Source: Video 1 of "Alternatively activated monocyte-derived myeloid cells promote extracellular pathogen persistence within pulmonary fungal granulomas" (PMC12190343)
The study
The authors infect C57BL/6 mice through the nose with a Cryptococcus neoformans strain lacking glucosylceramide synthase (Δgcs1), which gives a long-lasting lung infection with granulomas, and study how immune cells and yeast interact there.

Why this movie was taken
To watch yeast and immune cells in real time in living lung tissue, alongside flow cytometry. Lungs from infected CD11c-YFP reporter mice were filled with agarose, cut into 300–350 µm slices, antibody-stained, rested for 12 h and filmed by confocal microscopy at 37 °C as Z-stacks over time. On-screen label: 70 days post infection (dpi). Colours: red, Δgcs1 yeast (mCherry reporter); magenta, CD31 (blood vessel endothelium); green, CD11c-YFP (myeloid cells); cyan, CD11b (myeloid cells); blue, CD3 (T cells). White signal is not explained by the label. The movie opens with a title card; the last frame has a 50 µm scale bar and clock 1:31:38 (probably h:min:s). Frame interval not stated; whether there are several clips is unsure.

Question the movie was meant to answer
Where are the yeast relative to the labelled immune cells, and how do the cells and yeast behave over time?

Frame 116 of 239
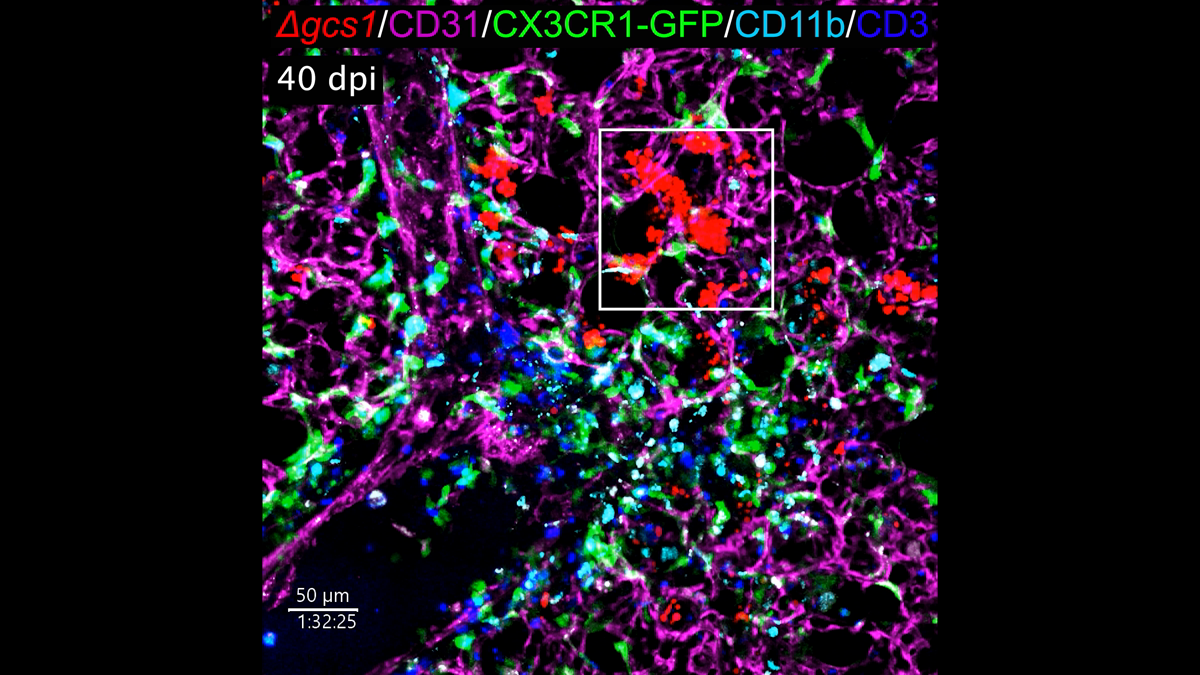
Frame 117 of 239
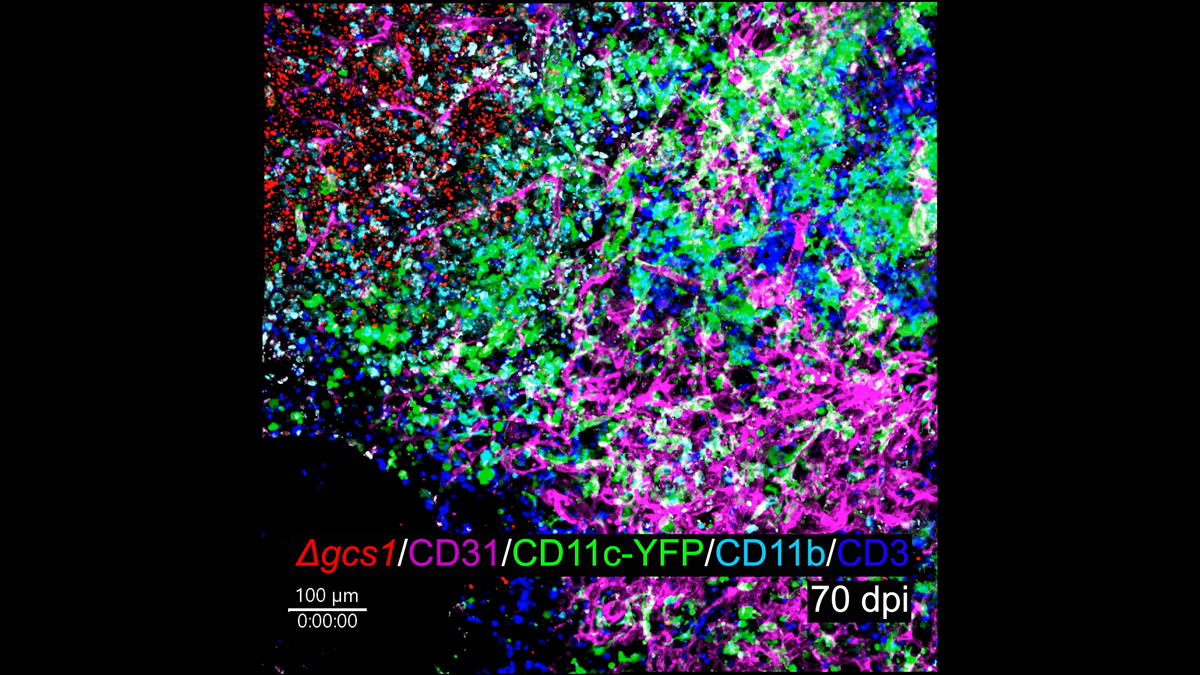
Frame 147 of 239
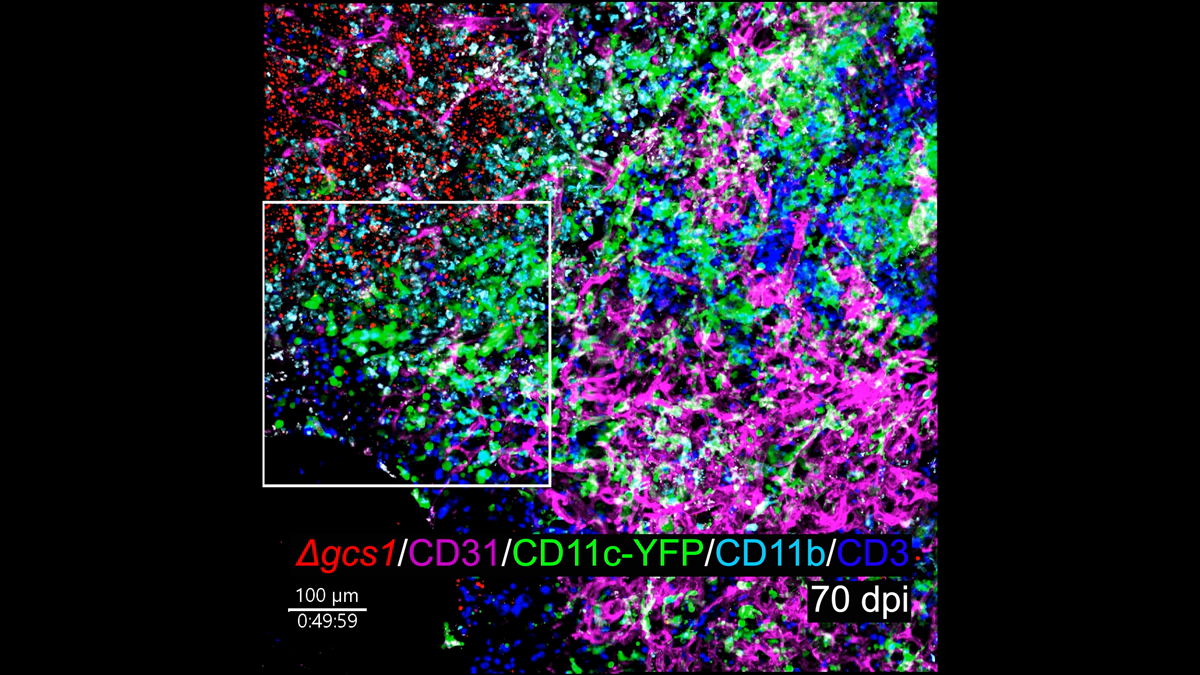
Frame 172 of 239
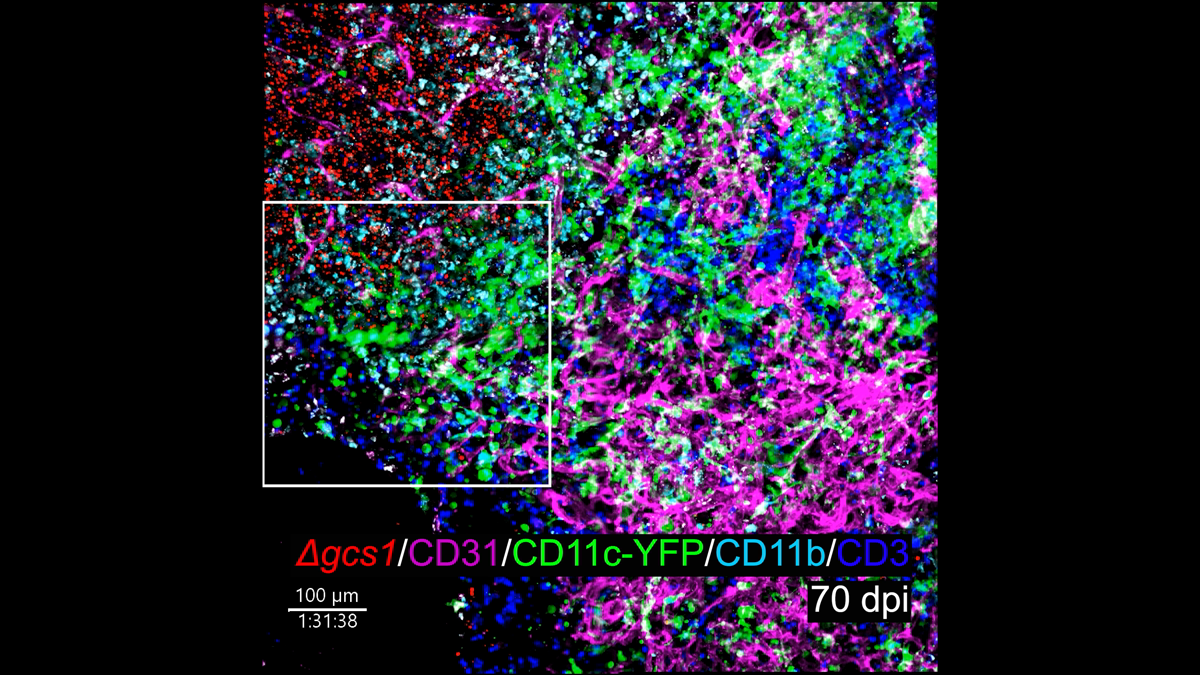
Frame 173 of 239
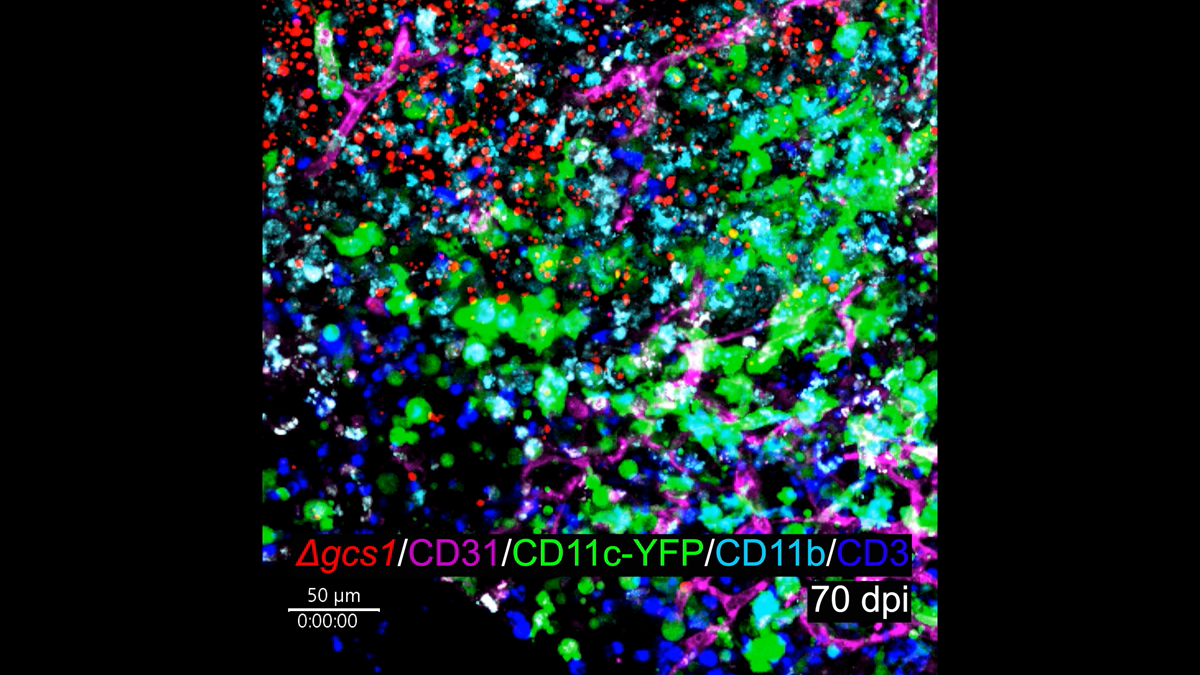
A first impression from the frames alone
A lone yeast travels about 90 µm along the free margin and passes a CD11c cell without uptake. Seen and measured in the notes: one mCherry yeast moves from about 0:43 to 1:10, up to 6–7 µm/min, while nearby small bodies stay still, then stops. Established: Cryptococcus yeast cannot crawl, and this speed is within the range of crawling leukocytes. Inference: an unlabelled or dim phagocyte probably carries it, which would be a route out of a contained lesion. Local drift in the open space at a cut edge remains possible.

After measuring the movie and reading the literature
A yeast slides along tissue edge, not alone
In one cut lung slice a fungal cell slides about 95 µm along the tissue edge in under half an hour, but other red bodies and many T cells in the same loose strip shift the same way, and what moves it (crowding T cells, local drift or a hidden carrier cell) cannot be told from this movie.

First, what is missing: no bead, depth, membrane label or actin block exists for this clip, so the cause of the movement is untested. The event is one yeast in one slice.

The movement is real. A red yeast comes out from beneath the caption and slides down the margin of the 70-day slice, 96 µm net in about 27 minutes, with steps up to 9 µm/min, while the whole field shifts by less than a pixel. It passes a branched CD11c cell at about 12 µm in projection, is not taken up, then stops and creeps back slightly.

It is not alone. In the same loosely filled strip at least three other red bodies go down, and none of 20 red track fragments moves up by more than 10 µm while nine move down. T cells lean the same way, 16 down against 4 up of 49. An earlier count made the T-cell bias stronger, 18 against 1 of 41, so its size depends on tracking. Fast red movement is confined to this strip: no red track exceeds 40 µm in neighbouring tissue (0 of 58), the zoom (0 of 21), 40 days (0 of 514) or Video 2 (0 of 326 and 0 of 856).

A current carrying everything would be the simplest account, but measurements go against it. Green bodies split 3 down and 3 up, magenta 5 and 2, white 1 and 3; a white speck and a green dot at the path hardly move. They could be anchored or at another depth. T cells spreading out of a crowded patch could shove free bodies along; T-cell area falls at the top of the strip and for a time rises at the bottom. Yet the yeast's closeness to T cells is not specific in time, its steps do not follow theirs (r = -0.09 and 0.26), and no stable partner was found. A hidden phagocyte is still possible, though no rim is seen, several carriers would be needed, and the paper's cytometry shows nearly all yeast CD45-negative.

The source passages, Extended Data Fig. 6, Figs 5 and 6 and the supplement do not report this motion. The nearest paper opened shows T cells making straight runs in lung explants, with drift as a known hazard. I rate displacement with the strip's contents at 65%, divided between T-cell jostling and passive drift. An escape route out of the lesion is not shown.

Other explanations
(1) Carried inside an unlabelled or dim phagocyte (first reader): about 20%. For: speed and halts are leukocyte-like; antibody may penetrate unevenly. Against: no green or cyan rim; 4 or more bodies would need carriers going one way; about 98.7% of mCherry+ events GXM+ CD45- in the plot shown (Fig. 5f), although that is dissociated tissue and does not exclude one carried yeast.
(2) Stably attached to one T cell: about 12%. Against: neither of the 2 automatic T tracks overlapping the run keeps its offset or matches its steps (r = -0.29, -0.09); T linking is imperfect, so this is weak evidence.
(3) Whole-field drift, splice or false track: under 3%.
(4) Self-propelled yeast: excluded by established knowledge.

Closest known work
Nearest opened: PMC5647329 (passages): T cells in explanted inflamed lung switch between confined and almost straight runs; drift is called a common problem and corrected. Same: lung explant, straight T-cell runs, drift risk. Differs: no yeast. What is left as new is only the observation that yeast-sized red bodies shift with T cells in one strip.
PMC5285505 (opened at passages): phagocytes carrying Cryptococcus imaged crossing a model blood-brain barrier; differs: yeast inside phagocytes, in vitro.
PMC9302974 (opened at passages): transfer of yeast between macrophages (Dragotcytosis); differs: cell-to-cell handover.
PMC6734394 (title and abstract opening only): neutrophils and Cryptococcus in brain vessels. PMC3708852 (same): NK cells kill Cryptococcus; no transport.
No report of T cells displacing extracellular Cryptococcus in lung appeared in ten searches; the search covers titles and abstracts only.

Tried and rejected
My first account, simple shared drift (an artefact) at 60%, was lowered after the direction test on other-coloured bodies. The first wide red tracker missed the fast run and gave swaps in dense yeast. A constant-offset T-cell partner was not found. T-cell closeness is not specific under time shift. Step synchrony is weak. Entry bias from the caption was tested with mid-strip starts: the red direction persists, but on only 8 fragments.

